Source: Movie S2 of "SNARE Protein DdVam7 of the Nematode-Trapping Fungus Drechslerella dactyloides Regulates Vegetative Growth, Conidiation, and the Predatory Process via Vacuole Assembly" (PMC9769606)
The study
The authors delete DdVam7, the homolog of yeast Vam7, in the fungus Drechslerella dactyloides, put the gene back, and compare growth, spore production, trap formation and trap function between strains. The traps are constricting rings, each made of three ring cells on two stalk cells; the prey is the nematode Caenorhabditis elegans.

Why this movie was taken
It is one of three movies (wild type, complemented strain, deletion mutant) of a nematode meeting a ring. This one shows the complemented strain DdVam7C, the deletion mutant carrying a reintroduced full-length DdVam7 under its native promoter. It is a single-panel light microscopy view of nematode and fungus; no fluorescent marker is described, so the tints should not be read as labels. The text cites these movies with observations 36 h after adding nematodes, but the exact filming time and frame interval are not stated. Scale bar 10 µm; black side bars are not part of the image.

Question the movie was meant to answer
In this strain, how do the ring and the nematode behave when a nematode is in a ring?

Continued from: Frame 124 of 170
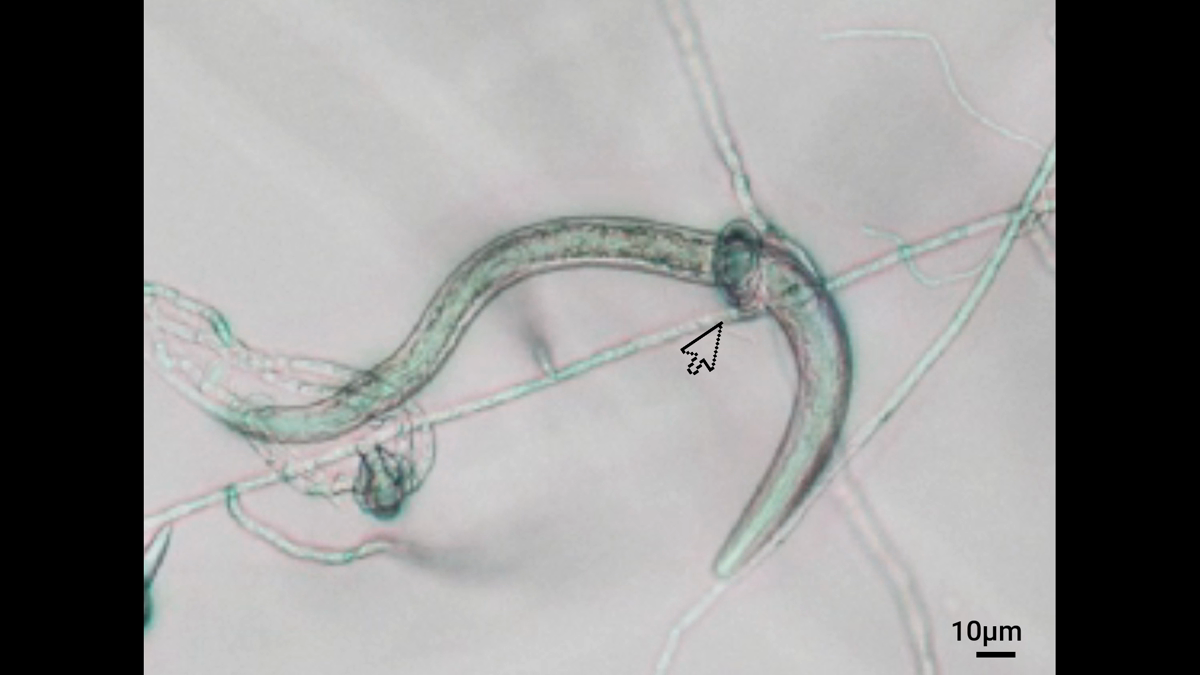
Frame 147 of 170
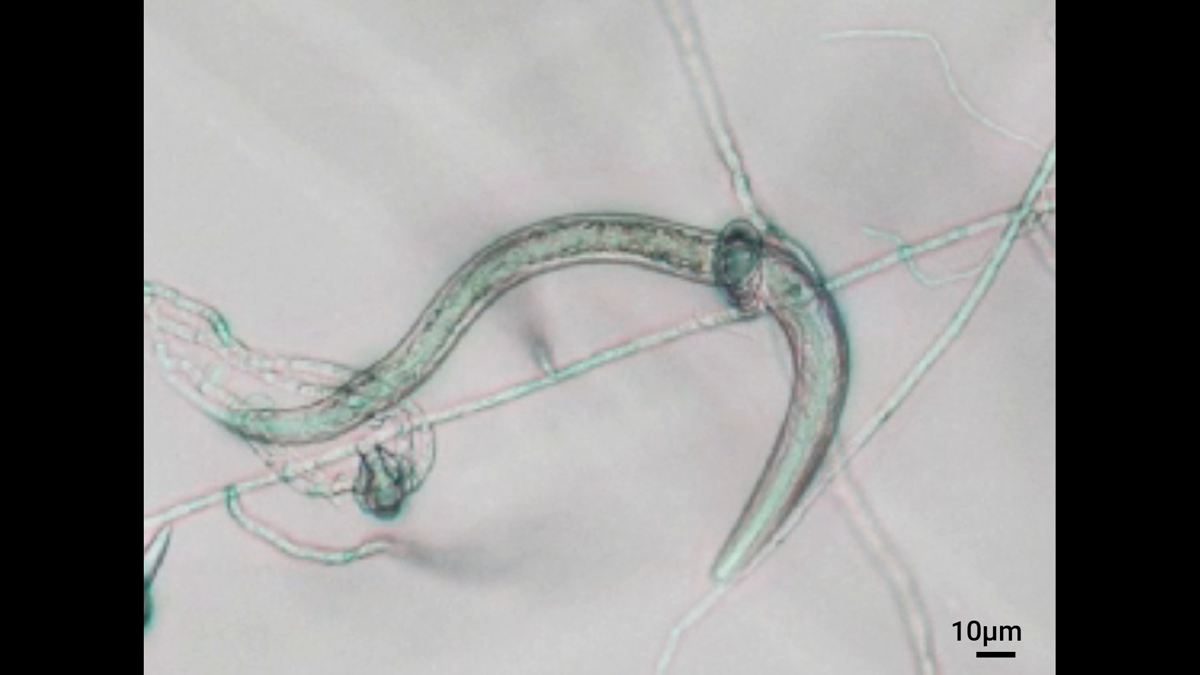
The worm is now almost still and remains held at the ring, with only a slow change of posture. Over this interval the crest of the rear body's arch drifts only about a micrometre, slightly upward and toward the ring, while the presumed head end straightens very slightly. Its tip stays within about a micrometre or two of its earlier place, and the dark granules just beyond the ring do not move at all, so the small late reach in the previous interval did not continue into escape. Low-level body-wall muscle tension could produce this drift, but elastic relaxation of the body could too, so the movement alone no longer proves active pushing.

The ring cells settle: after a very slight further filling, their outline stays constant, with no recoil. This fits cells that have reached their final volume and are kept firm by turgor. The worm bends sharply there but still has no visible waist behind it. The longer standstill strengthens the case for sustained retention, but does not separate fatigue, rest and touch-induced quiescence.

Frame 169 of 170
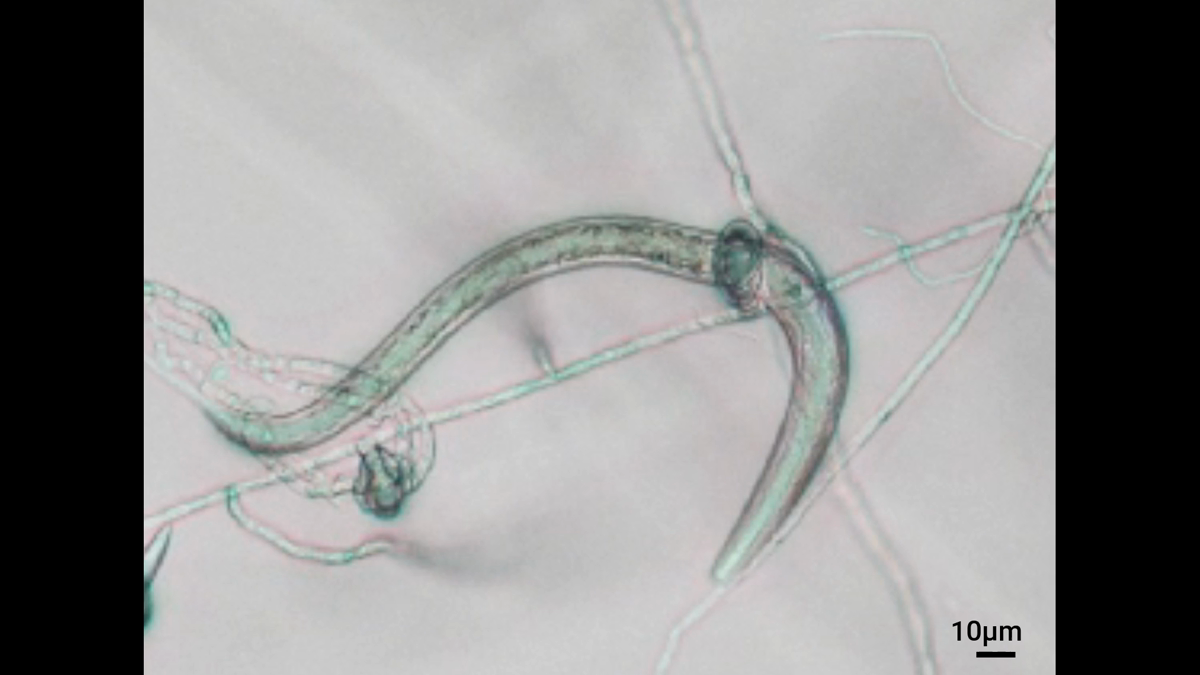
The worm is still alive and bending behind the ring, but remains held there. The tail-side body drifts slowly at first, then moves faster near the end: the flank between the arch and the old hyphal tangle straightens, while the trough at the tangle tightens and drops by about 2–3 µm. Tighter curvature in one region and straightening in the next is hard to explain by passive relaxation, so body-wall muscle is probably contracting again. The earlier standstill was therefore more likely a pause than paralysis.

The presumed head end barely moves and its tip gains no distance, so this effort does not become travel. Compression at the ring could be hampering the head side, but rest would look the same.

The ring cells keep their rounded outline unchanged through this renewed movement, and the worm still lacks a visible waist outside the ring. The complemented strain's ring thus retains a live nematode, most likely because its cells have inflated around it.

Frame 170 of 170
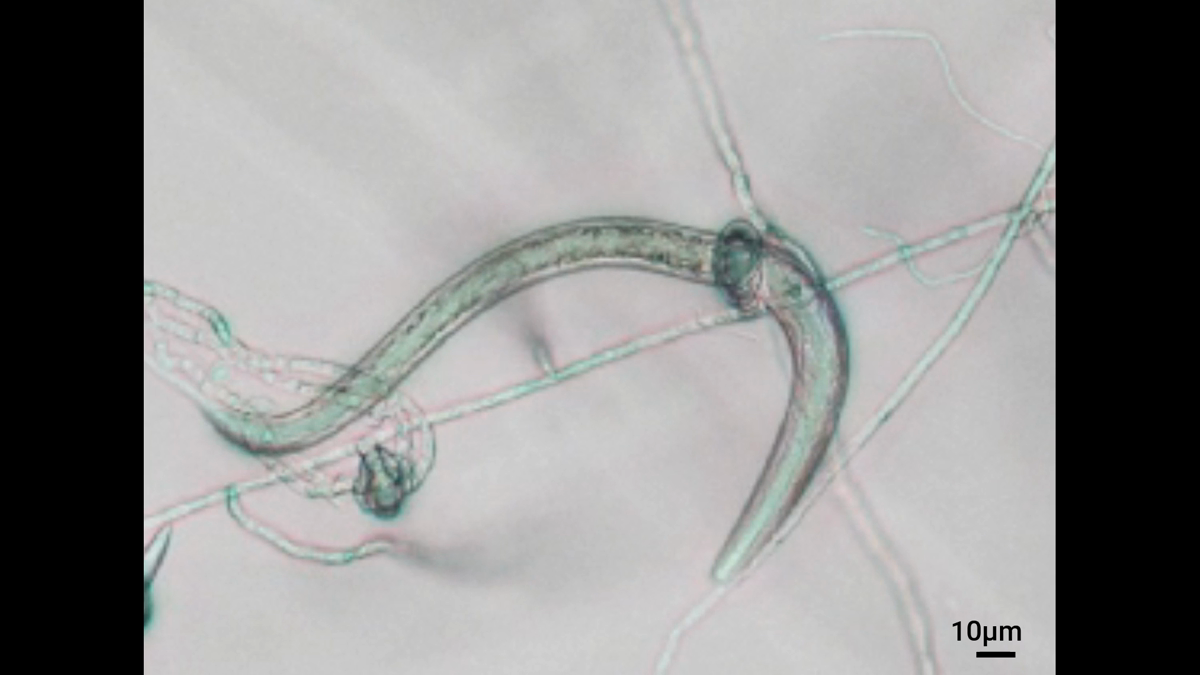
The nematode and ring show almost no change across this single frame step. The rear body's arch and flank shift slightly, but by less than about a micrometre, too little to count as a new bending stroke. The presumed head end, its tip and the dark granules beside the ring stay where they were, so the worm neither slips forward nor escapes.

The ring cells keep their rounded outline, and the entering body still has no visible waist. This fits swollen cells holding their volume by turgor; a stable tilt of an uninflated ring is now the less likely reading, because the domed crown has persisted through every later stroke. The step is too short to tell whether the rear muscle contraction just seen is continuing or has paused. The movie therefore ends with the worm retained in the complemented strain's ring. It shows neither death nor hyphal penetration of the prey.

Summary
A constricting ring captures prey when contact makes its three ring cells take up water and swell inward, while the hyphae anchor the trap. No clock is shown, so times are frame numbers.

A live nematode, probably head first, is already through the ring in frame 1. Through frame 61, body-wall muscle bends it on both sides, and it probably slides forward by roughly 20 µm while the narrow ring keeps its shape. Between frames 61 and 83 the worm slips several micrometres more, then stops as the ring changes. From about frame 66 the band widens by about a quarter, its crown becomes a rounded, double-walled dome, and the entering body drops about 3 µm from the crown. The supporting hypha does not move. This is most likely inflation of the ring cells.

The ring cell facing the viewer fills out slightly more until about frame 130, and the shape then holds to frame 170. The worm bows both ends around frames 89–101, its rear bend moving tailward as in forward crawling, but gains no ground. It is nearly still in frames 101–147 and its rear bends again before frame 169. It neither escapes nor dies on screen, and no hyphal penetration is visible.

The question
In the complemented strain, the ring most likely inflates around a live nematode and holds it. The worm slides in frames 1–61, the ring changes in frames 66–83, and the worm then bends repeatedly without advancing to the end.

The companion movies support this reading. The wild-type ring also turns from a thin band into rounded cells, mainly in frames 172–196 of its movie, and its worm stays held with a visible waist while it keeps moving. In the mutant movie the ring tilts as a worm passes but never gains rounded cells, and the worm slides out tail last. The complemented ring therefore behaves like the wild type in these examples.

Limits remain. The nearly edge-on view hides the lumen, no waist is visible outside this ring, a tilt is not fully excluded, and closure speed is unknown. One animal per strain cannot establish rescue by DdVam7, and immature rings of the normal fungus also let nematodes escape (PMC10651832). Counts of many mature rings are needed.

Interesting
1. The ring changed only after prolonged contact and sliding, and so did the wild-type ring. The trigger may need a wider body region or stronger pressure than the slender end supplies. Confidence is low to moderate, because the time scale is unknown and earlier contact was not filmed. A calcium reporter in ring cells, while probes of set width or force touch them, would test this in all three strains.

2. The worm bends on both sides of the inflated ring, then pauses, then bends again. Retention therefore comes before paralysis, as in the wild-type movie. The pause may be rest, fatigue or touch-induced quiescence, which C. elegans enters when caught by adhesive traps (PMC12205622). Confidence is high for movement, low for the cause of the pause. Worms lacking the sleep neurons ALA and RIS, or touch neurons, could separate these.

3. The ring cells seem to fill in two phases: a main change in frames 66–83 and a slight fill-out to about frame 130. The second phase could be slow water entry into merging vacuoles, which a Vam7 homolog might assist, or only the worm shifting the view. Confidence is low. Vacuole and membrane dyes, imaged in three dimensions during closure, would test it.

4. Fine folds appear in the worm beside the ring on its exit side from about frame 78, as the ring rounds up. The cuticle may be buckling under compression, or simply from bending. Confidence is low. A cuticle-collagen reporter, compared with equally bent free worms, would help.

